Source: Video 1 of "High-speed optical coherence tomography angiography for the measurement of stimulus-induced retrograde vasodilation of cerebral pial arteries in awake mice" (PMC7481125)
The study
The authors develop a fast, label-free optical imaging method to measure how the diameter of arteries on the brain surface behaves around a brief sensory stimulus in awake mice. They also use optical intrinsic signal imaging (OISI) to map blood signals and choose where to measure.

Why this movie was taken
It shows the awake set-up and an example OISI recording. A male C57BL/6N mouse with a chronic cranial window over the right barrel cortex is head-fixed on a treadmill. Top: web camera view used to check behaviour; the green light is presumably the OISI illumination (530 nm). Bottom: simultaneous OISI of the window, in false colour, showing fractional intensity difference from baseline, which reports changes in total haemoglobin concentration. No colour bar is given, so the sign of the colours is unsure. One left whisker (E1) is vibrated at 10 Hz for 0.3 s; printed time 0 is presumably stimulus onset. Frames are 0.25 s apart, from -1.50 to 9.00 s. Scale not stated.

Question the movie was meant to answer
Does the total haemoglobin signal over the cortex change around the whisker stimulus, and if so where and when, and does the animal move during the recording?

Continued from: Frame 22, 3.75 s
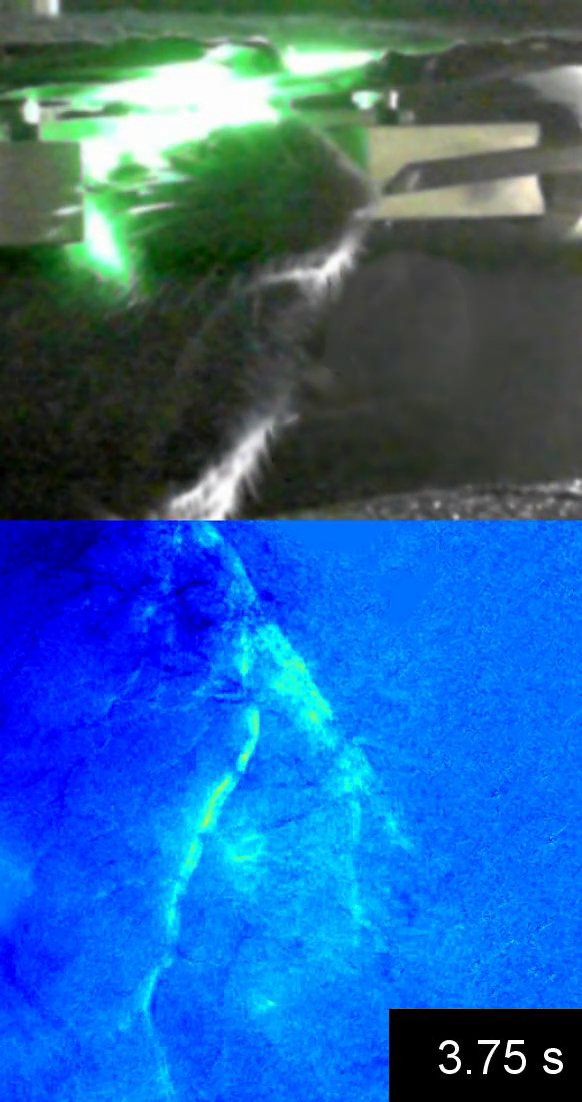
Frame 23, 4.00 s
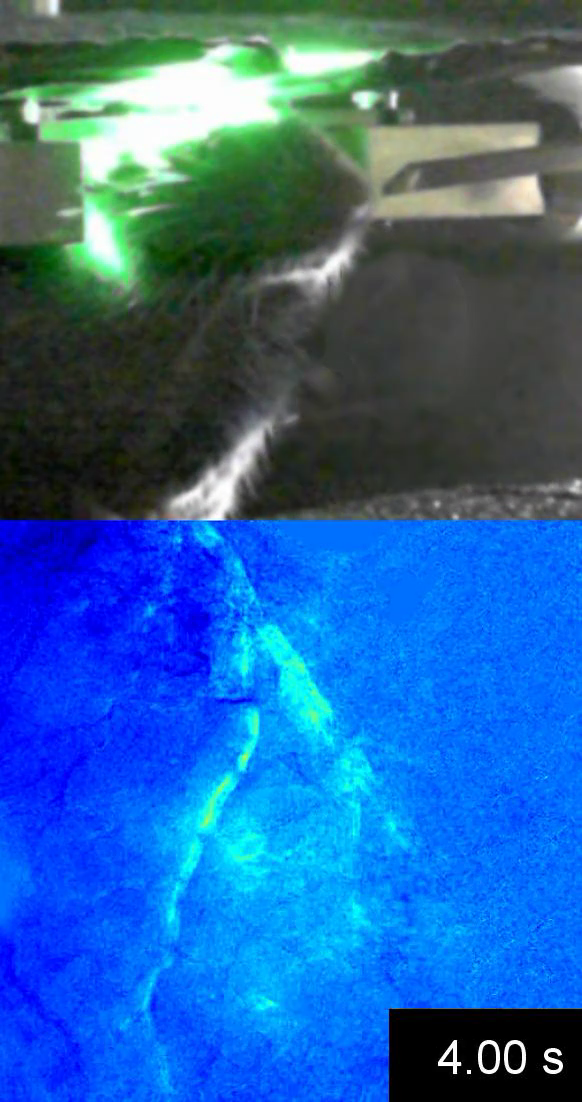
The cortex's undershoot is flattening out, and its parts no longer change together. The most depleted tissue, beyond the outlying vessel pair, recovers, and the dark fine branches crossing it lose contrast. Tissue farther down on the same side of the trunk stays low or dips a little more, with a thin vessel near its outer edge now standing out as depleted. The low zone is therefore becoming more even, as expected if arteriolar tone has stopped rising in the first region to fall but not yet in the rest.

The central trunk dims and thins slightly again, while the vessels along the flank-side margin hold. Tissue between them also edges up, and its two diffuse spots persist. A slow spontaneous swing in arteriolar tone could begin this way, but one step cannot establish a rebound.

The mouse's neck and chin fur now moves back toward its earlier position. This small fidget began about 0.75 s before the recovery, a plausible delay for movement- or arousal-driven dilation, so the upturn may not be purely spontaneous.

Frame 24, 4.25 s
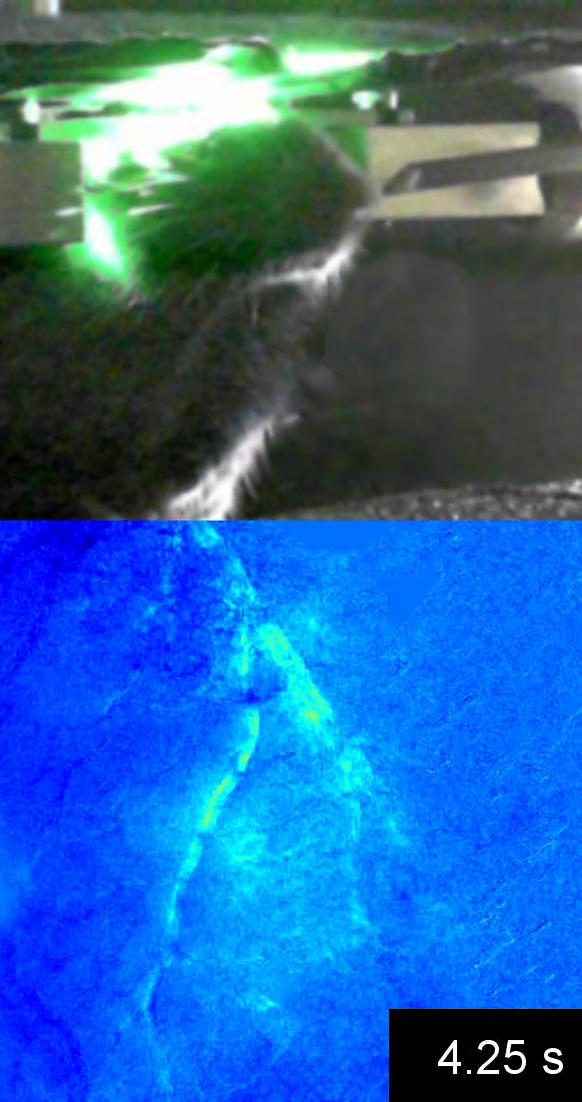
The cortex is starting to regain blood volume where it was most depleted, extending the recovery seen at 4.00 s. Haemoglobin signal rises most in tissue beyond the outlying vessel pair and beside the upper trunk, and only slightly beside the middle of the trunk, while tissue farther down the same side stays low. Tissue between the trunk and the flank-side margin also edges up more evenly, so its two spots begin to blend into their surroundings. Arteriolar smooth muscle is probably relaxing, letting microvessels refill; a slow spontaneous swing or recovery from the undershoot would both look like this, and so would a delayed effect of the fidget that began at 3.25 s.

The trunk and the flank-side vessels roughly hold their signal, so the gain is mainly in tissue. The mouse's face fur has largely settled, with only a small offset left at the chin.

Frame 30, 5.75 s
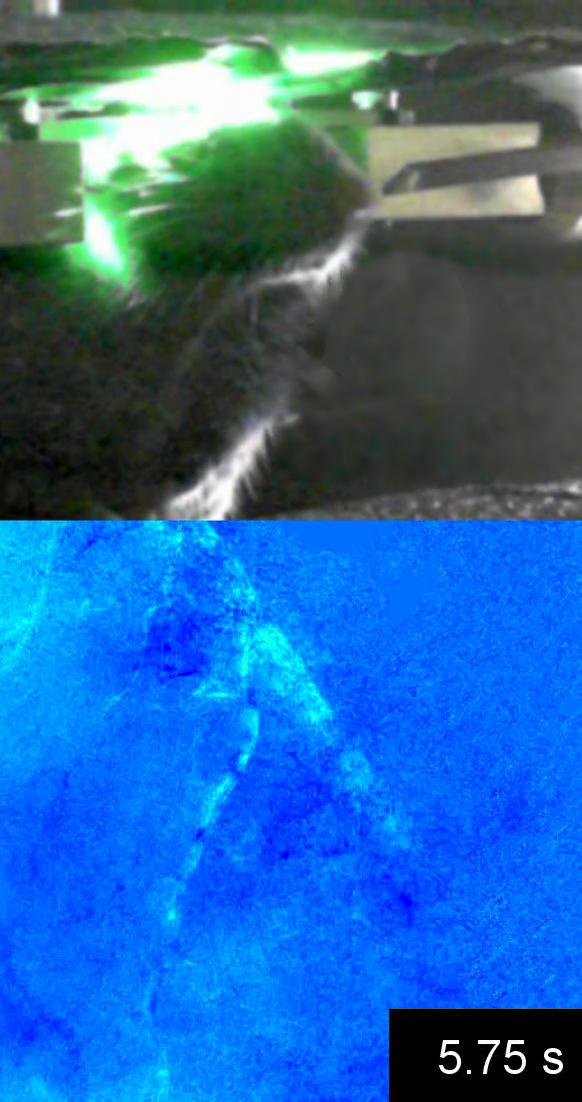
The cortex's two sides of the trunk now change in opposite directions, so blood volume is no longer following one shared swing. Away from the flank-side margin, the depleted tissue refills steadily until about 5.50 s, confirming the rebound suspected at 4.25 s. Beyond the outlying vessel pair, a strip rises above the far flank with a fairly sharp, curved edge, perhaps a vessel or perfusion boundary; by 5.75 s the wider gain there has stopped or slightly reversed.

Between the trunk and the flank-side margin, tissue loses signal, most clearly from 5.00 s, and part falls below the flank, as does a patch beside the upper trunk by 5.75 s. The trunk and margin vessels dim late, with the trunk breaking into short segments. At 5.75 s the ring site beside the trunk begins to stand out faintly again while the tissue around it is still falling.

Separate arteriolar territories are probably relaxing and constricting out of step, as in spontaneous vasomotion, though a late, local post-stimulus undershoot or an uneven response to the 3.25 to 4.00 s fidget remains possible. The mouse shows only tiny fur shifts at its lower body edge, arguing against locomotion.

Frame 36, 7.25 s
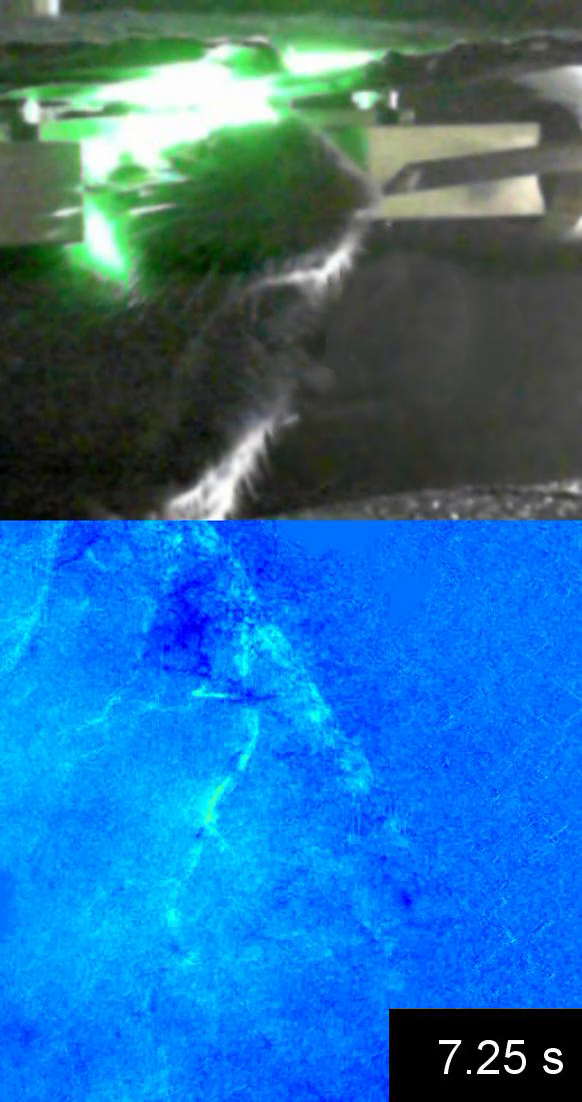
The cortex starts a second, smaller blood-volume rise more than 5 s after the stimulus, with the stimulator still, so it is probably spontaneous. By 6.00 s a small ring-shaped focus is clear beside the middle of the trunk, at the same site as at 3.50 s and before the stimulus. It strengthens to 6.50 s, while a halo of surrounding tissue rises after it, and by 6.75 s it merges with the neighbouring trunk segment, fine branches and surrounding tissue. The focus then fades, but the wider tissue away from the flank-side margin stays raised and the trunk segment stays strongest.

This order fits a penetrating arteriole relaxing first and dilation conducting into its surface parent vessel, perhaps driven by a burst of local neuronal activity, although a broader vasomotion swing overlaps it.

Tissue between the trunk and the flank-side margin recovers from its dip, and the vessels along that margin roughly hold. The patch beside the upper trunk shrinks a little but its core stays depleted, so territories remain out of step. The visible body stays still; fine whisking is unresolved.

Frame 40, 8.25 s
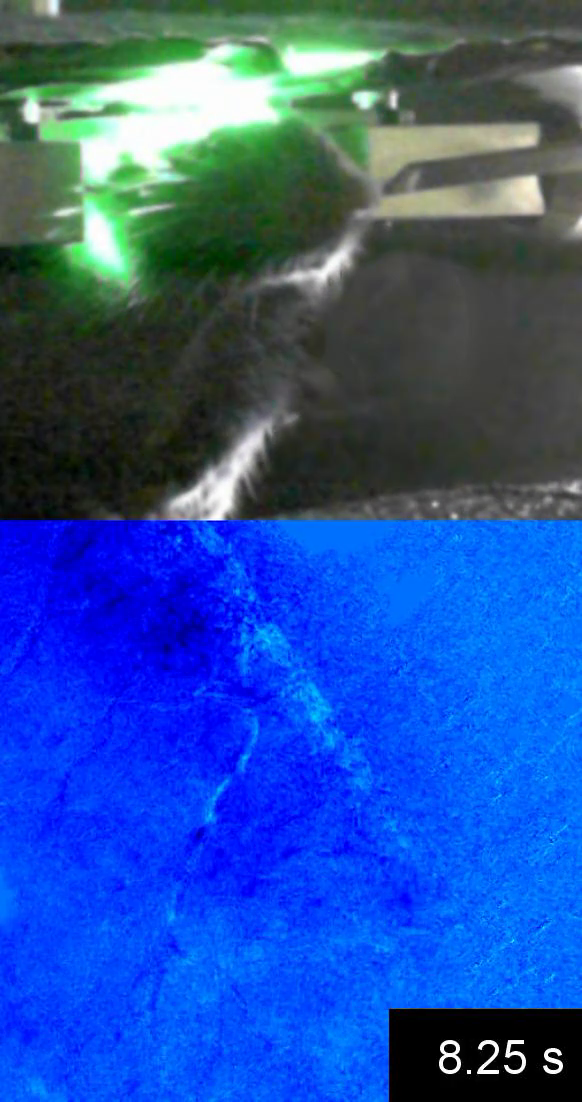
The cortex gives up its second, spontaneous blood-volume rise and sinks into a broad deficit, with tissue on both sides of the trunk now falling together after several seconds out of step. Haemoglobin signal drops at every step. The depleted patch beside the upper trunk deepens and its low zone reaches past the outlying vessel pair by 8.00 s, while tissue between the trunk and the flank-side margin sinks below the far flank. Tissue farther down loses less, and the flank itself changes little.

Arteriolar smooth muscle is probably regaining tone across several territories, with microvessels emptying behind it. Parts of the thin lower continuation of the trunk now read darker than their surroundings, as a narrowing arteriole would, while the trunk segment and the flank-side vessels dim with the tissue and stand out only because their surroundings are lower still. With no visible new stimulus, such a large fall strengthens the case that spontaneous vasomotion or an arousal change contributed to the 3 to 4 s undershoot. The visible body stays still.

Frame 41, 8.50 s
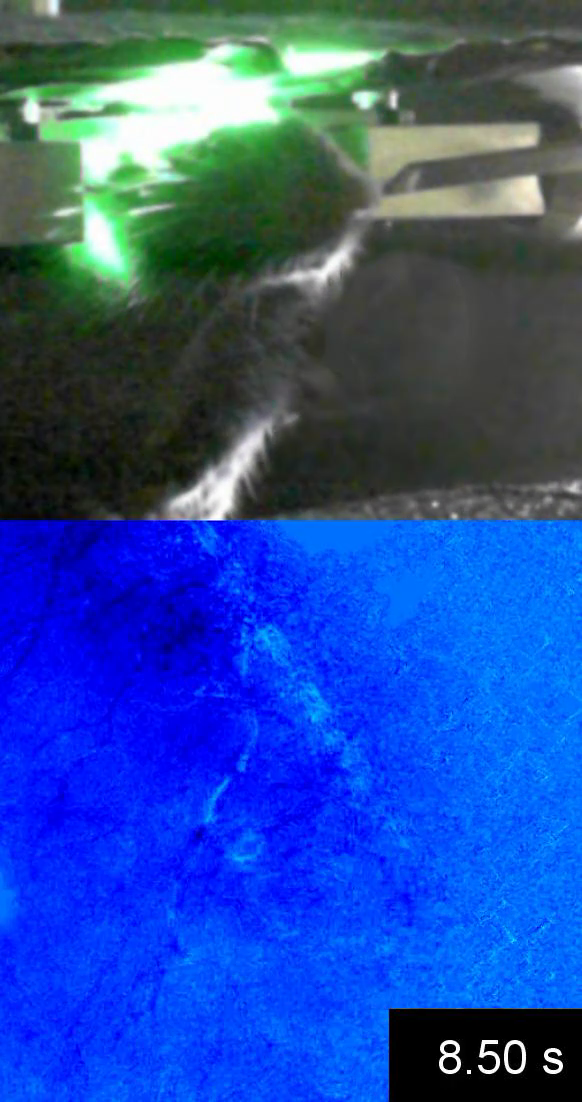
The cortex's blood-volume deficit deepens and spreads, with arterioles probably still constricting across several territories. Haemoglobin signal falls further in tissue away from the flank-side margin, from the upper trunk past the outlying vessels and into tissue lower down, while the far flank barely changes. Fine branches on that side now read darker than the tissue around them, as narrowing surface vessels would. The trunk segment dims and shortens, and its lower continuation loses most of its remaining raised signal.

Against this fall, the small ring-shaped focus reappears beside the trunk, at the 3.50 and 6.00 s site. Its return about 2.5 s after the previous one, the same interval as before, supports a fixed local source with its own rhythm. As at 6.00 s, it rises while the surrounding tissue is losing blood, so it is not simply part of the wider swing. A rhythm this fast exceeds the 0.05 to 0.25 Hz range usually given for vasomotion (PMC12361817). A penetrating vessel changing tone remains possible; a pulsation sampled too slowly, or another optical artefact, could also recur. The view of the mouse repeats the 8.25 s image, so movement cannot be judged here.

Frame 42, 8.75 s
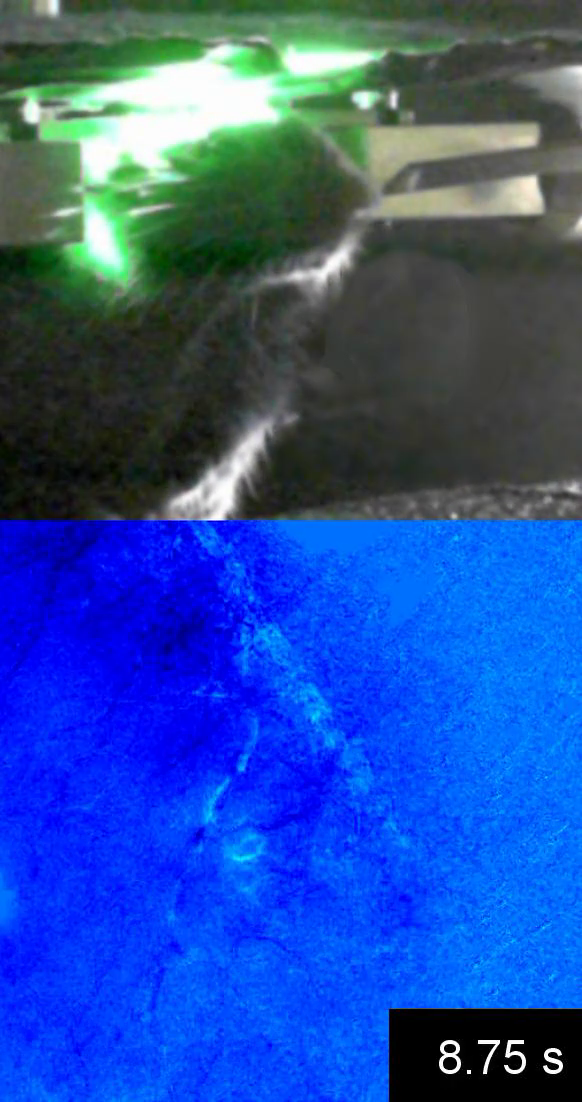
The cortex's blood-volume deficit stops deepening and perhaps begins to refill, suggesting that arterioles have reached the end of their constricting phase. The most depleted tissue, beside the upper trunk and past the outlying vessels, is almost unchanged, while tissue beside the middle of the trunk and between the trunk and the flank-side margin gains a little. The vessels along that margin gain about as much as the nearby tissue, so they do not lead the turn. This is one small step.

The ring-shaped focus beside the trunk strengthens and a halo begins to form around it, making a single-frame artefact less likely. A penetrating vessel dilating locally remains possible, but haemoglobin signal also edges up far from the ring, so a shared swing in tone explains the wider change better than spread from this site. Part of the trunk's lower continuation still reads darker than its surroundings, so recovery is uneven. The mouse's chin fur shifts very slightly, without any larger movement.

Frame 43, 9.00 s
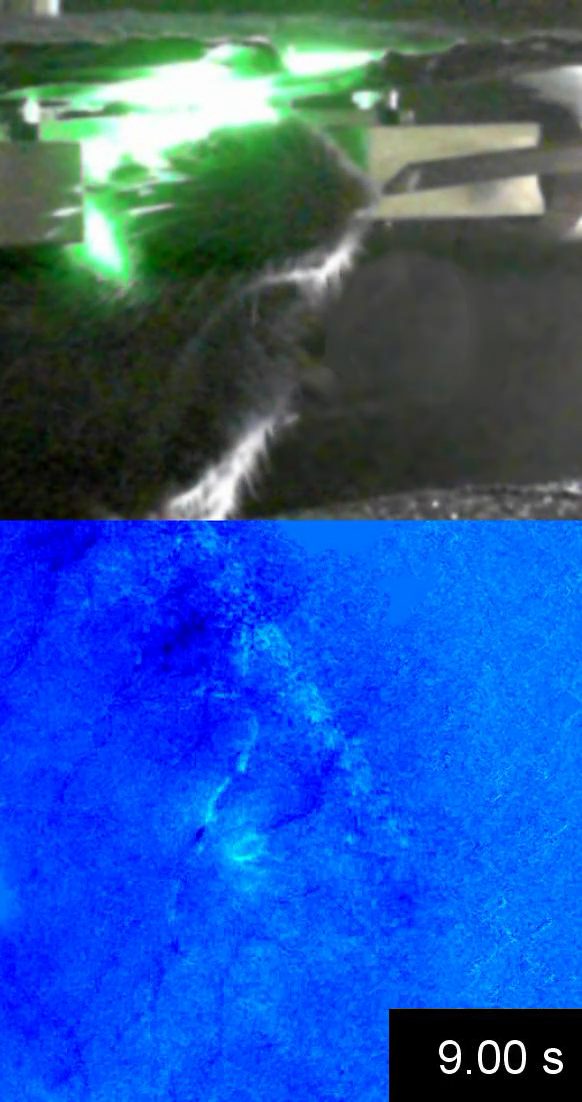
The cortex is now clearly refilling with blood, which confirms the turn suspected at 8.75 s. Haemoglobin signal rises across almost all the responding area, including the trunk segment and the vessels along the flank-side margin, while a smaller core beside the upper trunk and a strip near the outer edge stay depleted. Arteriolar smooth muscle is probably relaxing again and letting surface vessels and microvessels refill together, with some territories lagging.

The ring-shaped focus keeps growing and spreads into a diffuse halo with faint streaks, as it did at 3.75 s, though part of its outline remains. That fits a local vessel territory filling, though its cause remains unproven. With no new stimulus visible, the recurring swings look like spontaneous vasomotion: the two deepest deficits are about 5 s apart, within the 0.05 to 0.25 Hz range reported in awake mice (PMC12361817). The mouse's posture holds, but its chin fur moves slightly further than at 8.75 s, so a small fidget or arousal change may be beginning.

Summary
In awake barrel cortex, whisker-driven neuronal activity is known to relax arteriolar smooth muscle, and conducted dilation brings extra blood through surface arteries into microvessels. Here, the haemoglobin signal had already drifted between about -1.0 and -0.5 s, before the 0.3 s E1 stimulus. It edged up at 0.25 s and reversed clearly by 0.50 s, in a central surface vessel and the surrounding tissue together, with the largest change in the vessel. It peaked at about 1.5 s, long after vibration ended, while the far flank gained only about an eighth as much as tissue beside the trunk. Most of the gain was gone by 3.00 s, as expected if arterioles regain tone and microvessels empty. Tissue then undershot until about 4 s, with the trunk and the vessels along the flank-side margin recovering later. Refilling followed to about 5.50 s on one side of the trunk while the other side fell, then came a small rise around 6.75 to 7.25 s, a broad deficit by 8.50 s and refilling by 9.00 s. These later swings, without a visible stimulus, were probably spontaneous vasomotion or arousal changes, but the mouse fidgeted at 3.25 to 4.00 s, and in other awake mice fidgets drive much of the spontaneous signal (PMC8802326).

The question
The total haemoglobin signal changes strongly after the stimulus. The response is strongest in the trunk and its branches and extends over much of the window, fading toward the far flank, where small patches look camera-saturated. It is clear by 0.50 s, peaks at about 1.5 s and largely subsides by 3.00 s. The mouse does not walk, but it does move: neck and chin fur shift together at 3.25 s and return by about 4.00 to 4.25 s, with much smaller fur shifts before the stimulus, at 0.25 s and at 8.75 to 9.00 s.

The movie answers where and when clearly, best in the 0.25 to 3.00 s frames, although vessel and tissue onsets cannot be separated at 0.25 s per frame. It answers movement only partly, because fine whisking is unresolved and every fourth view of the mouse repeats the one before, including 0.50 s. The sign is inferred, and one recording with an unsettled baseline cannot fully separate evoked from spontaneous change.

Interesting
1. A small ring beside the middle of the trunk appears from -1.25 s, before the stimulus, and again at 3.50, 6.00 and 8.50 s, each time against falling or low surroundings, and in the later episodes a halo of tissue rises after it. The last three are 2.5 s apart; the same rhythm would put another near 1.0 s, where the evoked response would hide it. This is faster than usual vasomotion (0.05 to 0.25 Hz, PMC12361817) and slower than breathing. It could mark a penetrating vessel with its own rhythm. I am fairly sure of the recurrence and unsure of the cause, because a pulsation sampled too slowly could also look like this. Fast two-photon imaging of that site, with breathing and heartbeat recorded and an inert reflectance control, would test it.

2. Tissue on the trunk's two sides changes in opposite directions around 4.75 to 5.50 s, suggesting that arteriolar territories can uncouple after a shared response. I am moderately sure of the pattern but less sure of its cause, since the fidget came 1 to 2 s earlier. Many stimulated and unstimulated trials, with pupil, whisker, face and neuronal calcium recording, would separate vasomotion, arousal and a true post-stimulus undershoot.

3. The trunk keeps raised signal after tissue on one side falls to or below the flank's level (3.50 s). It could be a slowly recovering artery or a draining vein. The lag is fairly certain, the vessel's identity is not. Smooth-muscle labelling with direct diameter and flow-direction measurements would decide.

